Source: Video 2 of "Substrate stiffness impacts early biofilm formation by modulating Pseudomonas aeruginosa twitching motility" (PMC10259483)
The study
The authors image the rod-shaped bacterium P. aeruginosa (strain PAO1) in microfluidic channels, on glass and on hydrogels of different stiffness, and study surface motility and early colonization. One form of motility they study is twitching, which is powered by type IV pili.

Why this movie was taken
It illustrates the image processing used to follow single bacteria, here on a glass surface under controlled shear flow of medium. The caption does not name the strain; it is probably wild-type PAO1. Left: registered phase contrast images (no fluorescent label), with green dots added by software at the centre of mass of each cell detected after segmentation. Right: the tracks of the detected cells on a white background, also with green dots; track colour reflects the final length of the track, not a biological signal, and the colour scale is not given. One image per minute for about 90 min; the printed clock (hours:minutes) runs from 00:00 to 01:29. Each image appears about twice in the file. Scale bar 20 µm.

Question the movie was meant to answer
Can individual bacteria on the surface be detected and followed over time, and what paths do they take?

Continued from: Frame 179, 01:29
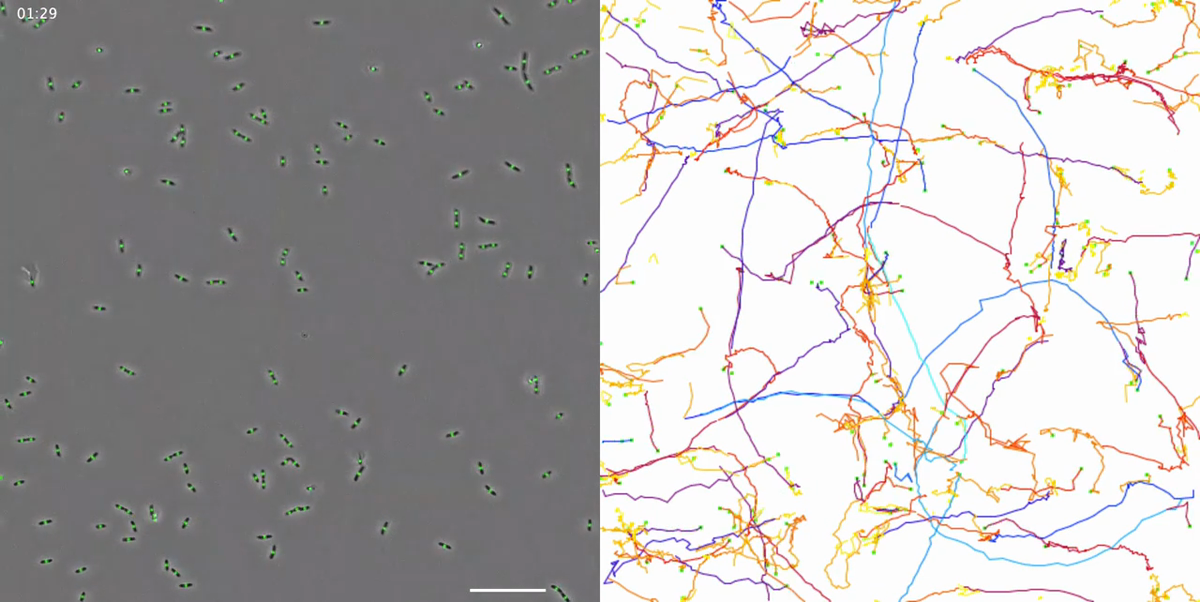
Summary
Isolated *P. aeruginosa* rods colonize glass through pulling, adhesion, division and exchange with the flow. Some cells stayed near their sites while others travelled along their long axes at about 1.5 to 2 µm/min from the first minutes (00:09). Cells passed in opposite directions around 00:19 and 00:35, so drag alone cannot explain the movement. Type IV pilus retraction is the probable motor, though pili are not visible.

Cells changed state repeatedly. Sitters set off (after 00:25), travellers paused to divide (00:35, 01:00), and still-joined sisters travelled as one unit (00:11–00:23). Sisters often parted unequally (00:15–00:23, 01:00, 01:08). Bodies tilted upright and lay flat again. Some cells vanished, probably detaching (00:04, 00:52), two of them on touching a neighbour (00:26–00:29), and others probably landed from the flow (00:13–00:15, 01:19).

Marked centres stayed near 58 for about ten minutes, then rose to nearly 150, most steeply after 01:04; separate bodies rose from a little over 40 to about 120. Chains on the right looked like a microcolony seed at 01:04 but had loosened by 01:15. At 01:29 the population was much denser but still scattered.

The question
Mostly yes. Many individuals can be detected and followed: smooth paths of tens of micrometres are established by 00:23 and 00:45. The paths are mixed. Some are long and gently curved, some are compact tangles from jitter, tilting and pivoting, and some alternate between the two. By 01:15 and 01:29 they cross much of the field without one shared heading.

Identity is less certain where a pinched rod receives two or more marks, so marks exceed separate bodies, and also at contacts and during jumps (00:26–00:27, 01:27–01:28), which could be slips or mislinks. One-minute sampling misses individual pulls. Without a pilus mutant or marked flow direction, the tracks show paths, not their cause.

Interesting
1. Sisters often behave differently: one leaves while the other stays (00:15–00:23, 01:00, 01:08). In other work, *P. aeruginosa* daughters can inherit unequal c-di-GMP because a polar phosphodiesterase goes to one of them (PMC3861689). That could apply here, but so could chance differences in grip. I am confident of the pattern, not its frequency or cause. Test: score all divisions with a c-di-GMP reporter and labelled pili, and compare a mutant that partitions c-di-GMP equally.

2. Upright posture is reversible and does not set mobility. One upright body crept about 8 µm (00:35–00:41) and another about 6 µm (01:15–01:22), while a third stood nearly in place (00:45–00:58). Pilus pull may compete with pole adhesion. I am fairly confident of the posture, less of the mechanism. Test: faster imaging of pilus and flagellar mutants at several shear rates.

3. Twitching scatters daughters and assembles rows that need not be one family (01:22). It may delay clonal microcolonies and mix lineages. In another movie of this study, cells on a soft gel had piled into compact clusters by about three hours while those on a stiff gel stayed scattered, which fits a balance between growth and spreading that depends on the surface. Moderately sure. Test: mix two fluorescent strains and compare clonal patches with a *pilA* mutant.

